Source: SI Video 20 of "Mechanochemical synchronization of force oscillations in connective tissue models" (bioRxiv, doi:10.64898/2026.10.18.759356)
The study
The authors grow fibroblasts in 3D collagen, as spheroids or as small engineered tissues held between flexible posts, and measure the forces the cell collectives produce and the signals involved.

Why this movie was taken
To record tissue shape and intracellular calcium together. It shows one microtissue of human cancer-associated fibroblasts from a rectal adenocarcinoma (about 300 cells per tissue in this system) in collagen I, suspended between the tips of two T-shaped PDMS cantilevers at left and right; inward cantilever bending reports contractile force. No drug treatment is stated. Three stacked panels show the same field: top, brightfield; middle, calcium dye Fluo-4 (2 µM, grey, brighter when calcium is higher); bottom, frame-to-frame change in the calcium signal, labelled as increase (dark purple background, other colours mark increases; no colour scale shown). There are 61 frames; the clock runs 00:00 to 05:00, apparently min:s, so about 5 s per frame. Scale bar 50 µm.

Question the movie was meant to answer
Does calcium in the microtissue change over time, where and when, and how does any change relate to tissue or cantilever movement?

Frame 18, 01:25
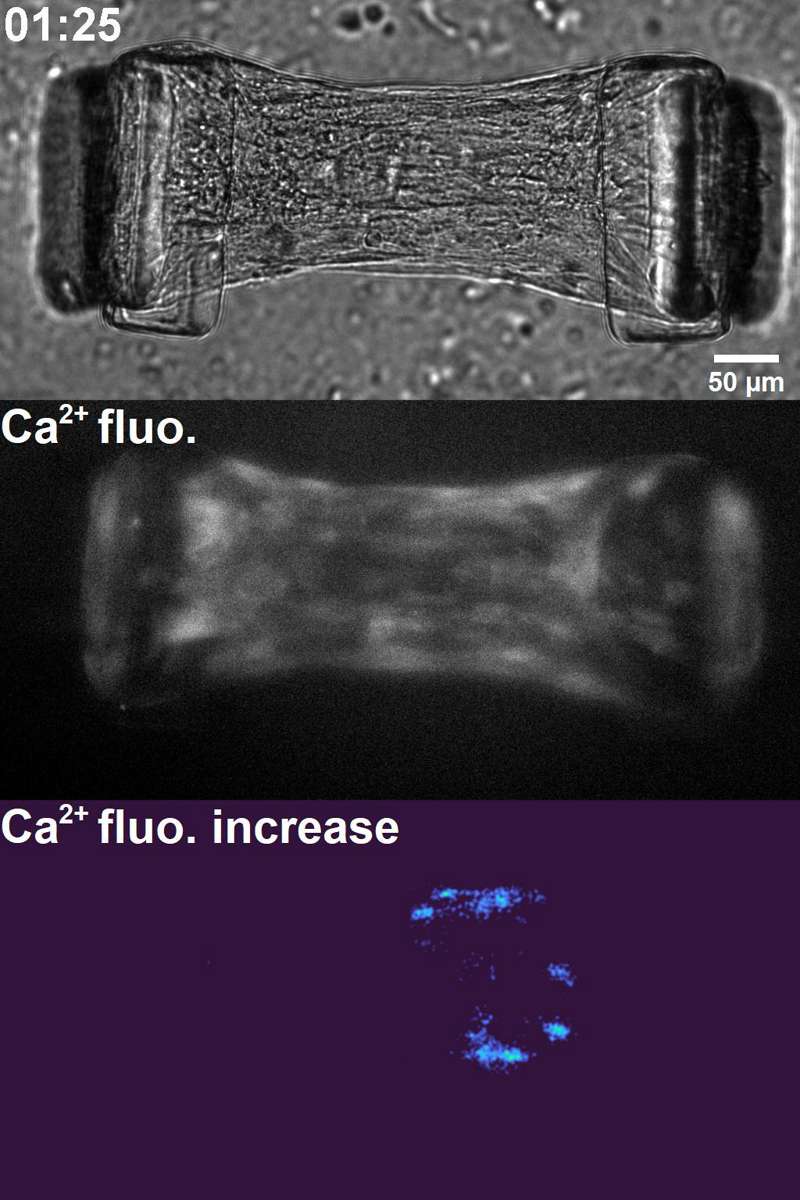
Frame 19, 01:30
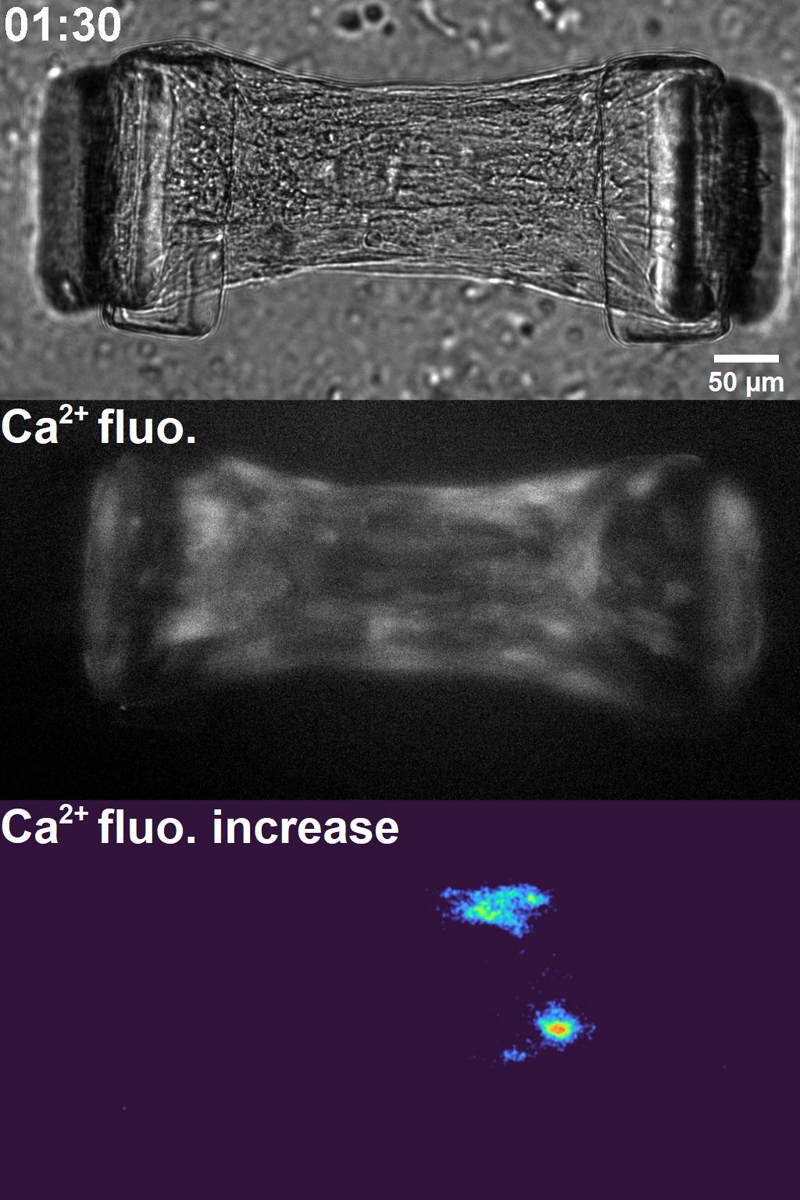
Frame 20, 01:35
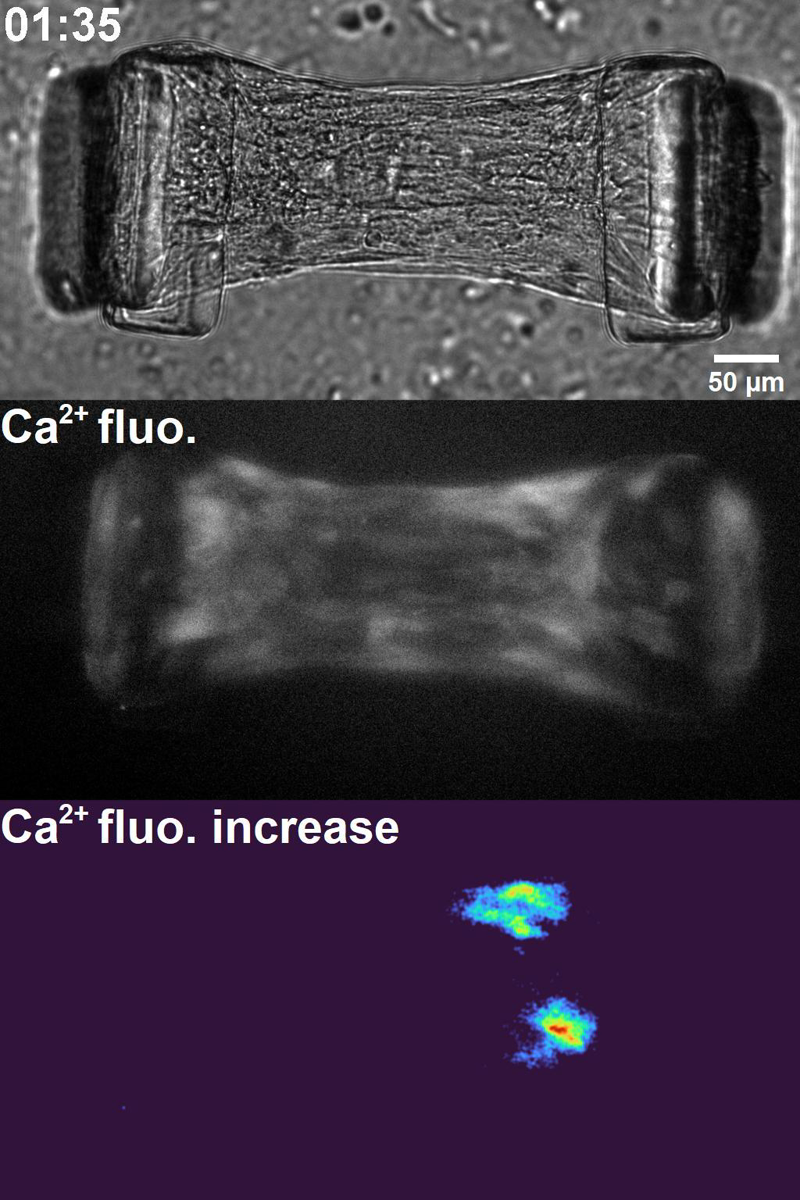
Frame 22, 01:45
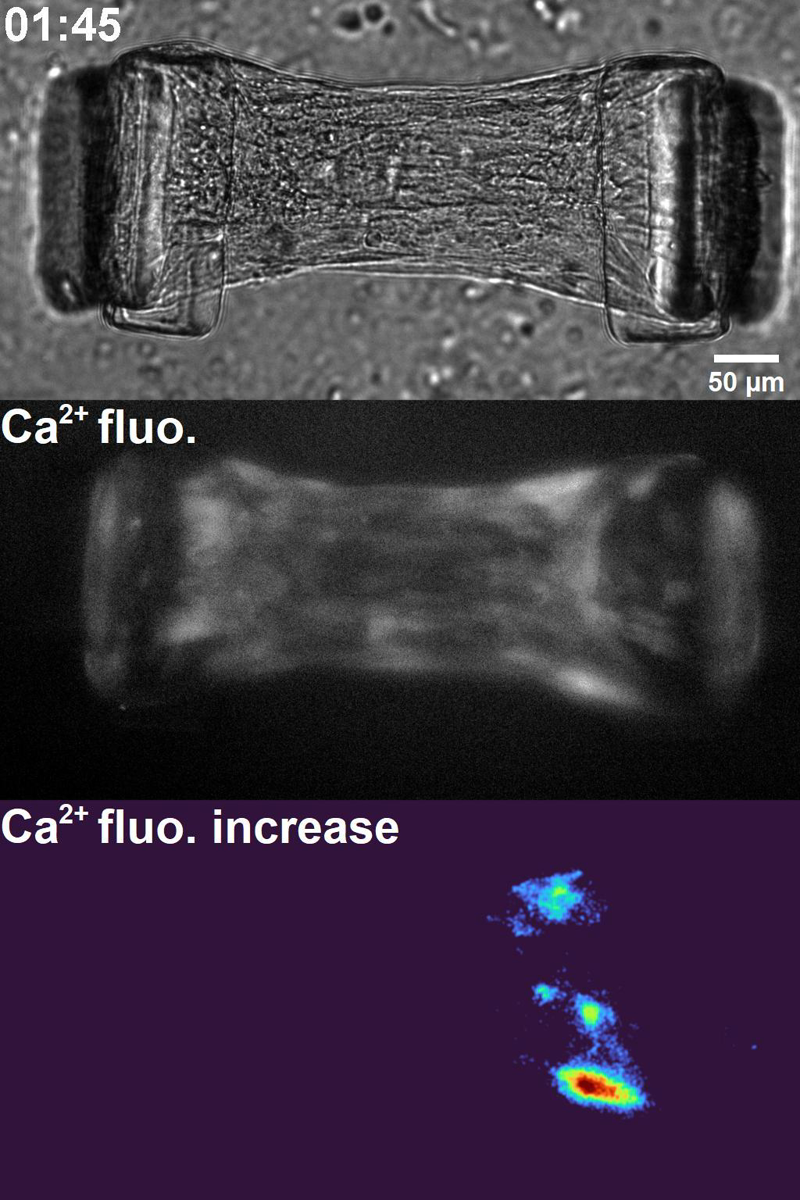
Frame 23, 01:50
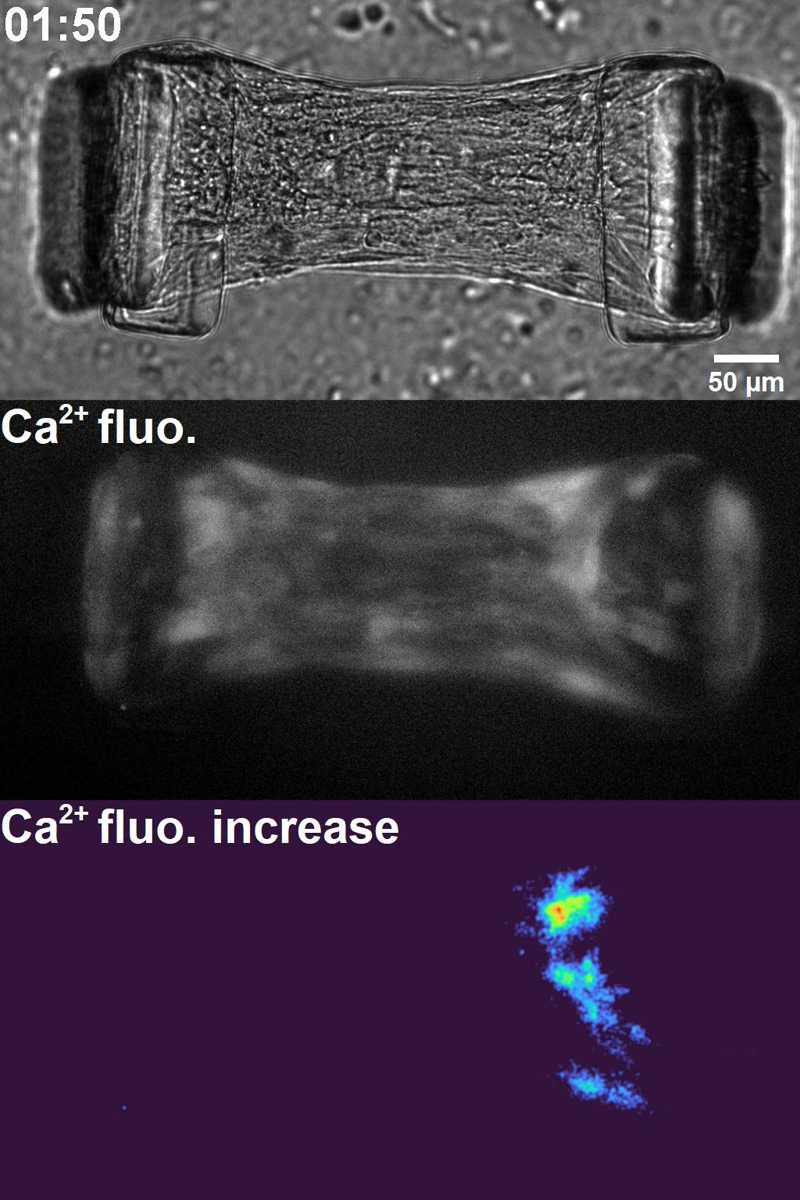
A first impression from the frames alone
Opposite sides of the strap fire at nearly the same axial position while the tissue between them stays quiet. Seen: at 01:25-01:40 rises on the first-edge side and near the opposite edge advance together toward the far post. They are separated by tissue with almost no signal, and a cross-tissue band fills in only at about 01:50. Inference: two independent cell-to-cell relays would have to keep pace by chance. A cue shared across the cross-section would align them without lateral contact, for example axial strain or tension, or a diffusing signal such as ATP. This is the movie's best hint that the wave may be partly mechanical. Bridging cells out of focus are a serious alternative.

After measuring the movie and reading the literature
Two edge fronts fit one spreading calcium wave
Two bright calcium fronts that seem to run in step along opposite sides of a small fibroblast tissue fit one wave spreading from a common area between them, with the middle rising more weakly, so the one complete wave recorded gives no need for a separate signal to keep the sides aligned.

This is one tissue with one complete calcium wave. The deciding tests of cause (volume imaging, a lengthwise cut, channel or myosin block) cannot be run, and no second microtissue calcium movie exists to check repetition.

The first reader saw the right half of the strap carry two calcium fronts, one per side, with quiet tissue between, and proposed a shared mechanical or diffusing cue. The fronts are real: raw Fluo-4 moves at 195 and 178 µm/min along the two sides, the lower leading by 8-12 s on average in 9 of 9 analysis settings. The quiet middle is overstated. At x=440-520, 8 of 8 middle blocks rise 18-37%. At x=520-600 a dip of about 20 s is real, but 6 of 6 blocks are above baseline, 4 of 6 with their half-rise at 99-106 s. Cell-free space 50 px from the edge peak is dark, though 12% of the signal spreads 30 px. The coloured panel deepens the gap, behaving like a 30-40 s difference rather than one frame.

Arrival times suggest an ordinary cause. In the left part the lower side fires late in 5 of 5 columns; in the middle and right it fires early in 10 of 10. After an early upper-left flash, one isotropic wave from the left interior at 201 µm/min describes 149 blocks with RMS 8.8 s. On left-out columns it errs by 9.3 s against 11.4 s for a straight axial front. Sides fed from a source between them need no coincidence.

Evidence against is substantial. An axial cue with free timing fits almost equally (8.9 s, more parameters). Sideways spread is stepwise, and near x=355-385 the lower side precedes the adjacent middle by roughly 10-20 s, so the relay path is unseen. The second wave repeats spread into the middle but is cut off before the lower edge. I therefore put the single-wave reading at about 75%.

Mechanics do not time the front directly: stretch of 0.1-0.3% peaks at 25-60 s, calcium arrives at about 80-106 s, and half-shortening at 110-125 s. Slow priming by tension remains possible and untested.

The preprint already plots this wave along the axis, with speeds from 28 tissues and delayed force (ED 20, Fig. 7). Its other relevant figures show forces or spheroids. I found no comparison of the sides. The nearest opened outside paper, PMC12153901, reviews relay and stretch mechanisms. What remains is a two-dimensional arrival map of one wave: a modest correction, not a new coordination mechanism.

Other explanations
1. Shared axial strain or tension aligns the sides (about 12%). For: stretch of 0.1-0.3% ahead of calcium at x=530-590; free axial timing fits nearly as well (RMS 8.9 against 8.8 s); calcium and strain speeds do not differ in the paper (ED 20e). Against: stretch peaks at 25-60 s, calcium comes at about 80-106 s, half-shortening at 110-125 s; sides are reversed left against right (5 of 5, then 10 of 10 columns). Tension without strain is unmeasured.
2. Diffusing signal such as ATP (about 10% as a separate aligning cue). It could equally be the relay of the single wave; this movie cannot tell.
3. Out-of-focus bridging cells (about 50%; compatible with the best explanation). For: weak middle rise. Against: no depth information; texture in the middle exceeded quiet frames but did not follow resting texture (correlation -0.32 to 0.24).
4. Display or motion artefact for the whole pattern (<3%): raw signal shows it.

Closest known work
Nearest, opened: the source preprint (PMC13738475, read by DOI): same wave, similar axial speed, strain and force timing; left over here is only the two-dimensional arrival map of one wave. PMC12153901 (opened, passages): review of intercellular calcium waves, including gap-junction relay in NIH-3T3 fibroblasts and stretch/Piezo1/ATP routes; same general mechanisms, no two-sided front in passages read. PMC3653915 (opened, passages): mechanical environment tunes myofibroblast calcium oscillations; no travelling front in passages read. Abstract only: PMC5640625 (astrocyte waves, gap junction near and ATP far); PMC9911700 (optogenetic contraction in fibroblast microtissues; no calcium wave in the abstract).

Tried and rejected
Glare as the whole middle signal: rejected in simple form, with 12% spread at about 30 px kept as a caution. Texture test for in-focus middle cells: inconclusive. Chain test (142 of 146 blocks have an earlier neighbour within 35 µm): too permissive to count as proof. Spheroid two-front test in Video 19: two near-synchronous events, unreadable. Stretch as immediate trigger: timing does not fit. My earlier reading of steady sideways travel at 200 µm/min from the corner: withdrawn, since the spread is stepwise and the best-fit source lies in the interior. The second wave not reaching the lower side: expected from the first wave's 45 s delay, so it is uninformative about alignment.

